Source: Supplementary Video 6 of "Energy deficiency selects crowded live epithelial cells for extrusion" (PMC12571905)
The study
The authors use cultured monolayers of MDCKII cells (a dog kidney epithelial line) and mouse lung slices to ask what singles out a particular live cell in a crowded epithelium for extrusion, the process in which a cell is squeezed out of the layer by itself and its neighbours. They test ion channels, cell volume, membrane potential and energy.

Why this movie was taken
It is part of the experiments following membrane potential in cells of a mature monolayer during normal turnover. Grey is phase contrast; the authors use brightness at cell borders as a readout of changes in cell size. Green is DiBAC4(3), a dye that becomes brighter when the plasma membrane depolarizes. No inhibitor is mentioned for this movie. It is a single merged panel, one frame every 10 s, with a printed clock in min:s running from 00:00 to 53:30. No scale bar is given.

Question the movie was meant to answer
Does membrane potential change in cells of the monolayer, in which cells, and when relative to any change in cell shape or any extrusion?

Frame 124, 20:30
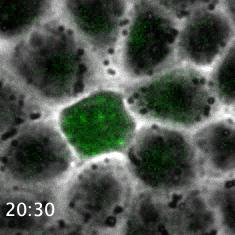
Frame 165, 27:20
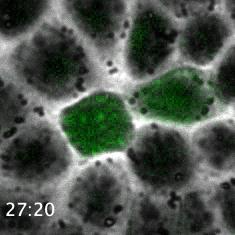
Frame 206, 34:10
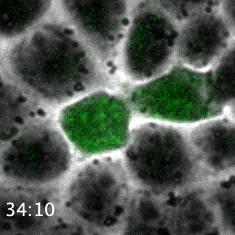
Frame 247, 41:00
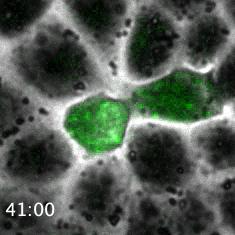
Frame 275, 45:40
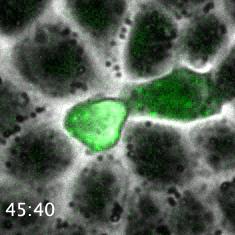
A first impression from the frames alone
The bright rim weakens at the interface between the two depolarized cells while it strengthens against polarized neighbours. Seen: from about 06:00 to 27:30 the central cell has a crisp bright rim on the side facing the second cell. After the second cell fills with DiBAC4(3), that segment becomes pale and diffuse (29:00 onward). Meanwhile the second cell's lower border against the dim lower right neighbour becomes intensely bright. Established: phase halos depend on optical-path differences between adjoining regions. Inference: the rim may report a height or volume mismatch between neighbours rather than shrinkage of one cell alone, so it cancels when both sides shrink. Border lightening would then under-report shrinkage in adjacent pairs. Loosening or remodelling of this particular junction is another possibility.

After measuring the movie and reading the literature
Bright rim fades between two depolarized cells
In one pair of touching cells in one movie, the bright line along their shared wall faded within a few minutes of the second cell also losing membrane voltage, while that cell's lower border became much brighter; why it fades was not tested.

Two touching cells in this MDCK sheet depolarize about 17 minutes apart, so one shared wall can be followed with neither, one and both cells affected. No height, volume or junction measurement exists for them, so the cause of what follows is untested.

While only the central cell is green, its edge toward the second cell gains a crisp rim, from 155 to about 210 grey levels. When the second cell fills with DiBAC (midpoint frame 161), the rim falls from 200±5 to 136±3, midpoint frame 166. Control borders between dim cells are at 142 and 177 by then. Of the second cell's five other borders, two gain about 55 levels, both on its lower edge; two gain no more than a control; one dims. None of the central cell's four other borders changes clearly. Focus, drift and bleaching are poor explanations.

The wall's bow also reverses: +1.5 px at first, -1.0 px with one cell changed, +2.6 px with both. A pressure or volume imbalance that is then relieved would do this, but the edge is found by an intensity threshold, so the fading rim may contribute.

Voltage difference alone does not set brightness. Of nine borders between a depolarized and a dim cell, four are clearly brighter than controls, one is borderline and four are not. Video 2 and Fig. 1a show beaded lightening between neighbours as well, and whole-sheet hypertonic shock still raises bright area.

Other movies give no second case of fading (0 of 3 examined). In Video 5 one touching pair darkens together: all six outer segments brighten and the shared wall does not (48 to 39), apart from brief beads. It was dim beforehand and may be sister cells or one cell with two nuclei. Another contact between two darkened cells stays bright. Voltage was not imaged there.

The paper uses this movie in Fig. 3a and marks only the central cell. It thresholds bright area as a sign of shrinkage. Referees warned that shape can alter brightness and the authors conceded that lightning need not mean shrinkage. Phase halos are a known edge artefact. I found no account of the paired case, but Fig. 2 and Extended Data Figs 1, 3 and 5 were not opened.

I put a step in optical path or height at about 50%, and interface tilt or overlap at about 30%. That clusters are under-counted by the assay is a conjecture from one wall. Confocal height with a junction marker, across several adjacent depolarizing pairs, would decide it.

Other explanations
1. Change of interface tilt, or overlap of one cell over the other (about 30%). For: C's apparent edge advances about 4 px toward S and the rim turns wide and pale (FWHM 14-16 to 17-21 px). It would also allow S|right to dim and C|LR to stay pale. Against: the Video 5 pair stays dark without obvious overlap. Needs z-sections.
2. Junction loosening or remodelling (about 10%). For: beaded bright spots run along junctions in Video 2. Against: the authors expect separation to let more light through, which predicts brightening; no gap is seen. Untested without a junction marker.
3. General relaxation of C's rim with time, as in the paper's 'relax' phase (about 6%). Against: 0 of 4 other borders of C fell clearly at frame 165.
4. Artefact of focus, bleaching, drift, green bleed-through or compression (about 4%). Against: drift below 1 px, control borders changing by 1 and 12 levels, S's lower border moving the opposite way, and a fall of 64 levels against a scatter of 3-5.

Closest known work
Nearest opened: PMC12571905 (source paper, opened in passages and figures). Same movie and readout; it treats rim brightness as shrinkage of a cell and, in what I read, does not report fading between two affected cells.
PMC5364506 (Halo-free Phase Contrast Microscopy, opened in passages): phase halos are an edge artefact that distorts measured thickness; it does not, in what I read, treat two adjoining epithelial cells.
PMC4055627 (CellFIT, search opening only): forces inferred from curved cell edges, the principle behind reading the bow.
PMC6787039 (search opening only): validation of force inference in epithelia.
Left as new: one timed example of a phase rim fading at the wall shared by two depolarized cells. Searches for junctional lightening and halo limits found no such report, but they cover titles and abstracts only.

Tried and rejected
Rule that mixed-voltage borders are bright: rejected, 4 of 9 lie within or below the control range. Projected dark area of C and S by threshold: masks leak and S jumps at frame 168 (2760 to 3648 px), so it is not used; taken at face value it gives no sign of S shrinking in outline, and C's area is nearly flat until about frame 172. Second Video 5 contact (upper left and middle cell): stays 138-183, a corner contact with a bright wedge, counted as against or unresolved. Lower right cells in Video 5 viewed, not interpretable as a shrunken pair. Videos 2 and 4 searched by eye only. Rises at S|top and S|top-right (10-11 levels) do not exceed a control border's drift (12 levels), so they are not used as peak gains. Video 3 and the remaining figures could not be opened.

